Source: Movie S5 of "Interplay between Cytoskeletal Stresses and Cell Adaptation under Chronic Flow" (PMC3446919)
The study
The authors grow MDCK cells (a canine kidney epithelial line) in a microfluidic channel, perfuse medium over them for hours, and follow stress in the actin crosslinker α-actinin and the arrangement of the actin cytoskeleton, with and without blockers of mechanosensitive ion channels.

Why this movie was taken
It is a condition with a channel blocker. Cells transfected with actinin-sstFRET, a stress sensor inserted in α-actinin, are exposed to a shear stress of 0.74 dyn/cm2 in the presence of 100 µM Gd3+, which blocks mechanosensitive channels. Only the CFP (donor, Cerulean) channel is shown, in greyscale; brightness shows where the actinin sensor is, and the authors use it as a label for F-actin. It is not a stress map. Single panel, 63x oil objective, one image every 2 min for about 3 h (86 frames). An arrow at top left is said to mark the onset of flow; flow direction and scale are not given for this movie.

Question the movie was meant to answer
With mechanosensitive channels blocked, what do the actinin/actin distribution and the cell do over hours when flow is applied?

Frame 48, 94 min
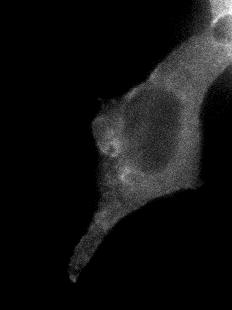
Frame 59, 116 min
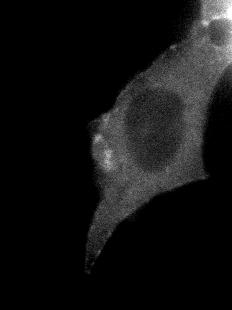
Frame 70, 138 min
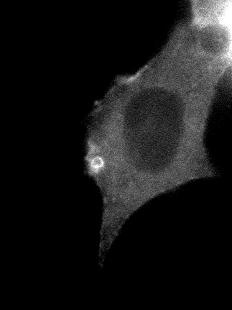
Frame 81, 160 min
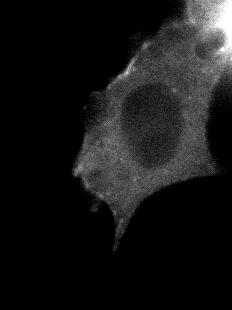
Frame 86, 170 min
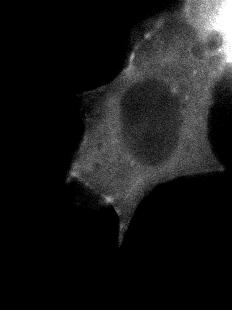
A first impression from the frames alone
A single compact actinin ring forms, fills unevenly and breaks up, and dark rounded areas with actinin rims follow at the same shoulder. Seen: a bright ring with a dark centre at 136-138 min becomes lopsided at 140 min, and by 144 min it has been replaced by edge patches and an inner spot. At 150-154 min a dark rounded area with a brighter border sits close by, just inside the new corner. Known: macropinocytic cups, podosome rosettes and actin-coated vesicles can all look like this. Inference: ring, inner spot, then dark area fits cup closure and inward movement best, but the frames do not show the ring becoming the dark area.

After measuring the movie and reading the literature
Actinin ring flashes briefly beside a ruffling edge
In one kidney epithelial cell, under flow with gadolinium, a single bright ring of the actin crosslinker alpha-actinin about two micrometres wide appeared beside a ruffling edge, stayed almost in place for four frames (6 to 8 minutes) and was lost, leaving a dark spot where its centre had been; it resembles ordinary fluid uptake, but nothing in the movie can prove that.

One closed alpha-actinin ring formed in one of one Gd3+-treated MDCK cell filmed, in four of 86 frames. What it was cannot be settled: no dextran, membrane, PIP3 or vinculin marker is present, imaging is wide-field, and frames are 2 min apart. The one movement test available, inward travel of the dark spot, came out against the first reading.

The ring is real. It is weak or absent at 132-134 min, complete at 136, and still present at 142, one frame later than reported. Its crest is about 4 px in radius, or 1.8 um across by the Fig 4c bar. Crest reads 232 and centre 142 at 136 min; one side brightens at 140 min, and the ring is more even again at 142. It moves 3-4 px. Absolute contrast is 33.9 against a median best of 7.4. Frame differences are smooth. In the simultaneous FRET-ratio movie the ring stays within the range of edge-matched margin discs while CFP roughly doubles, so it is probe accumulation rather than a donor-only change.

Two parts need changing. Partial rings and arcs recur on this shoulder at 74-106 min, so the ring is one event in a ruffling region. And the dark area does not first appear at 150 min: at 144-146 min a pit lies within 1-2 px of the former hole and can be linked to the end. That narrows the gap the first reader flagged, but a second dark area lies beside it, and pits this deep occur near this edge in 20 of 59 earlier frames. The same control undercuts a pit seen 2 min before the ring, so I do not claim a vacuole came first. The spot stays 57-66 px from the nuclear centroid; the margin advances past it.

A macropinocytic cup or freshly coated macropinosome is the most economical reading, at about 60%. Actin- and filamin-coated macropinosomes that shed their coat are published (PMC8590015), as is one ruffling area yielding several macropinosomes (PMC8355319). A coated older vacuole, an unclosed circular ruffle and a podosome remain possible.

The paper does not report it. Its rings are perinuclear or peripheral actin, and Fig 4c shows this cell only at other times. No compact ring was seen in S1 or S3 (0 of 2), but my detector could not certify absence. Curled ruffles appear in S1 without Gd3+ and before flow, so neither can be named as cause. The test is dextran plus a PIP3 probe at 5-10 s intervals, with and without Gd3+.

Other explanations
1. Actin coat assembling on an already present vacuole: about 17%. For: f68 pit at the ring hole, ring nearly stationary, spot persists. Against: one frame; 20 of 59 control frames have such pits.
2. Small circular dorsal ruffle or folded ruffle that never closes: about 14%. For: arcs here at 74-106 min, curled ruffle in S1 before flow. Against: crest radius about 4 px in all four frames; dark spot afterwards.
3. Podosome or small rosette: about 6%. For: ring-shaped, nearly stationary (half of the first reader's refuter). Against: isolated and single. No substrate-side or vinculin evidence, so not excluded.
4. Imaging artefact: under 3%.
Cause by flow or Gd3+: untested. One cell, no Gd3+ control movie without flow, ruffling also occurs in S1 without Gd3+ and before flow.

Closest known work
Nearest: PMC8590015 (opened, passages): nascent macropinosomes in RPE1 cells have a transient actin and filamin A coat and leave it through gaps. Same: bright actin-crosslinker ring round a dark lumen near ruffles, then loss. Different: RPE1, filamin, membrane and lipid markers, timescale of seconds. Left as new: only an unmarked alpha-actinin example in one MDCK cell under Gd3+ and flow.
PMC8355319 (opened, passages): macropinosomes form mostly by colliding ruffles; one ruffling area gives several. Macrophages, PI3K probe, 3D.
PMC9012786 (opened, passages): Piezo1 activation inhibits EGF-induced ruffling and macropinocytosis in A431 cells through Ca2+ influx. Related to channel block, but no Gd3+ or GsMTx4 experiment was found in the passages read.
PMC4823870 (keyword search inside the paper gave no gadolinium match; otherwise abstract only): CaSR and macropinocytosis in macrophages.
PMC5481797, PMC4289068 (circular dorsal ruffle waves), PMC5765046 (podosome rosettes): abstracts only, not opened.

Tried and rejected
Normalised ring detector on S5, S1 and S3: fires on edges and noise in 84-100% of frames, candidates viewed and not rings. First dark-pit null included background and was discarded, redone in cytoplasm and near the margin, which weakened the pit evidence. Whole-circle centre search in a check gave invalid centres for f69-72; replaced in a check. Unmatched FRET annulus comparison replaced by the edge-matched one. Inward movement tested and not found. Searches on alpha-actinin in ruffles, MDCK and shear with macropinocytosis, Gd3+ with macropinocytosis, MDCK podosomes gave no direct match.

